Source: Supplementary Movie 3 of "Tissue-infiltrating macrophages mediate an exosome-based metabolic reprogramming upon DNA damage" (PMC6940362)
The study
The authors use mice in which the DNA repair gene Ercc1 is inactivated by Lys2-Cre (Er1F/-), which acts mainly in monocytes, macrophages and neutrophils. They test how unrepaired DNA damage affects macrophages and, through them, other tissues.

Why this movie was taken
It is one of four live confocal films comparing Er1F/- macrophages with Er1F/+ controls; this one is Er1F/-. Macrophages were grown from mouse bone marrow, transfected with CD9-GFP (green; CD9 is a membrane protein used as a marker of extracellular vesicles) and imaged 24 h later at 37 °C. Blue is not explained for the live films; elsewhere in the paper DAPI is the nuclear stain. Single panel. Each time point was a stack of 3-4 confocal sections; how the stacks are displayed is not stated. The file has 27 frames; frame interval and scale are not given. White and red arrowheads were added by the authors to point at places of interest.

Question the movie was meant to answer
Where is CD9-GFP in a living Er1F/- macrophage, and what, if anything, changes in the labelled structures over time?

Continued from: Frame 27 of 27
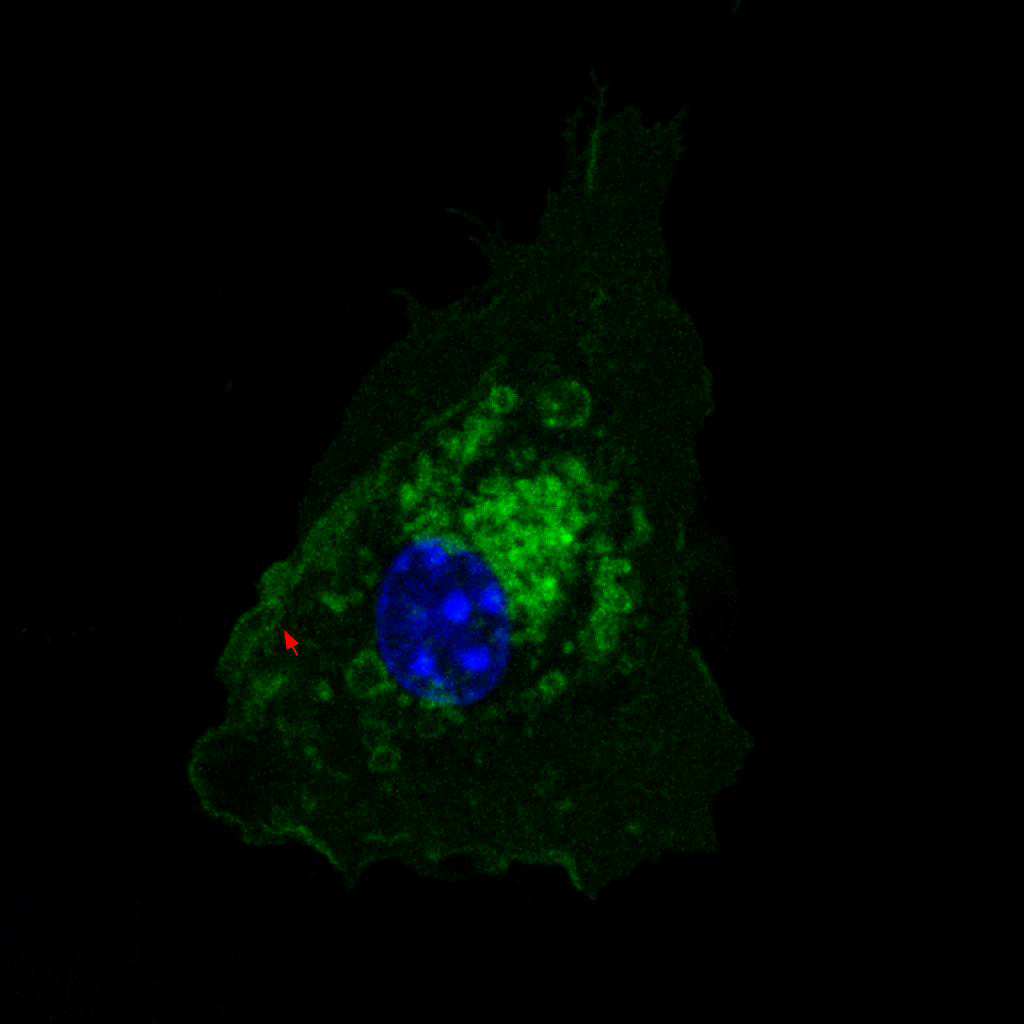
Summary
Macrophages continually exchange membrane between surface and endosomes, and CD9 marks both. Times are frame numbers, because the interval is not given. This Er1F/- cell kept most visible CD9-GFP in a dense perinuclear pool, probably Golgi and endosomes, and on vacuole rims, with less on its surface. In frames 1–7 it ruffled vigorously, and folds mostly rose and collapsed without visibly sealing. The imaged plane moved toward the substrate side between about frames 3 and 10, so the thin lamella, faintly present from the start, mostly came into view; real advance of its front was modest. With the plane then nearly steady, a strand in the lamella became a closed CD9 ring by frame 15, probably a macropinosome, and moved about a third of a nuclear diameter toward the nucleus by frame 19. An open fold near its origin became a second closed vacuole by frame 23, which later approached and abutted the first. At the flank margin one small ring formed by frame 19 and was lost by frame 24, and another was lost by frame 27, while a spot from a collapsed ruffle moved inward as a tiny ring. The nucleus stayed intact, and two large vacuoles persisted throughout.

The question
The movie answers partly. The location is clear: CD9-GFP lies in the perinuclear cluster, on vacuole membranes, and on ruffles and lamella edges (frames 1, 7, 15). The changes are also clear, though their direction is less so. Surface folds turn over, and two vacuoles appear to form peripherally and move inward (frames 11–19 and 19–27), which favours uptake over secretion. The authors describe a newly made vesicle-like structure and, at the red arrowhead, fusion with the cell membrane. The movie supports the first; for the second, and for the unmarked ring lost at frames 21–24, an unsealed cup flattening back fits as well as outward fusion. No vesicle is seen outside the cell, so exosome release is not shown. The two Er1F/+ films show sedentary cells, and neither shows a comparable ring forming and moving inward, but one also has a perinuclear pool, vacuoles and shifting CD9-rich margins. With two control cells, shorter films and no intervals, ERCC1 loss cannot be called the cause.

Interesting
First, both inward-moving vacuoles arose at nearly the same place in the lamella (frames 11–23). This could be a local site of repeated cup formation; moderately sure, from two events. Fluid-phase dextran with an actin or PIP3 reporter would test uptake and recurrence. PI3K inhibition should stop sealing while sparing ruffles, as it does in other macrophages [PMC8355319].

Second, both rings lost at the flank margin (frames 21–24 and 25–27) had grown from edge curls or ruffle remnants. They may be cups that opened again rather than vesicles secreting; moderately sure that they came from ruffles, low confidence on whether they ever sealed. A pH-sensitive CD9 tag or a membrane-impermeant dye, in fast z-stacks, would separate open cups from sealed vesicles.

Third, the vacuole beside the nucleus keeps an almost constant distance from it while the nucleus shifts by more than a quarter of its own diameter (frames 1–27). It may be tethered, or simply carried with the surrounding cytoplasm; the association is clear, tethering only a guess. Rab7, LAMP1 and ER markers would identify it and its contacts, and microtubule depolymerisation would test what holds it.

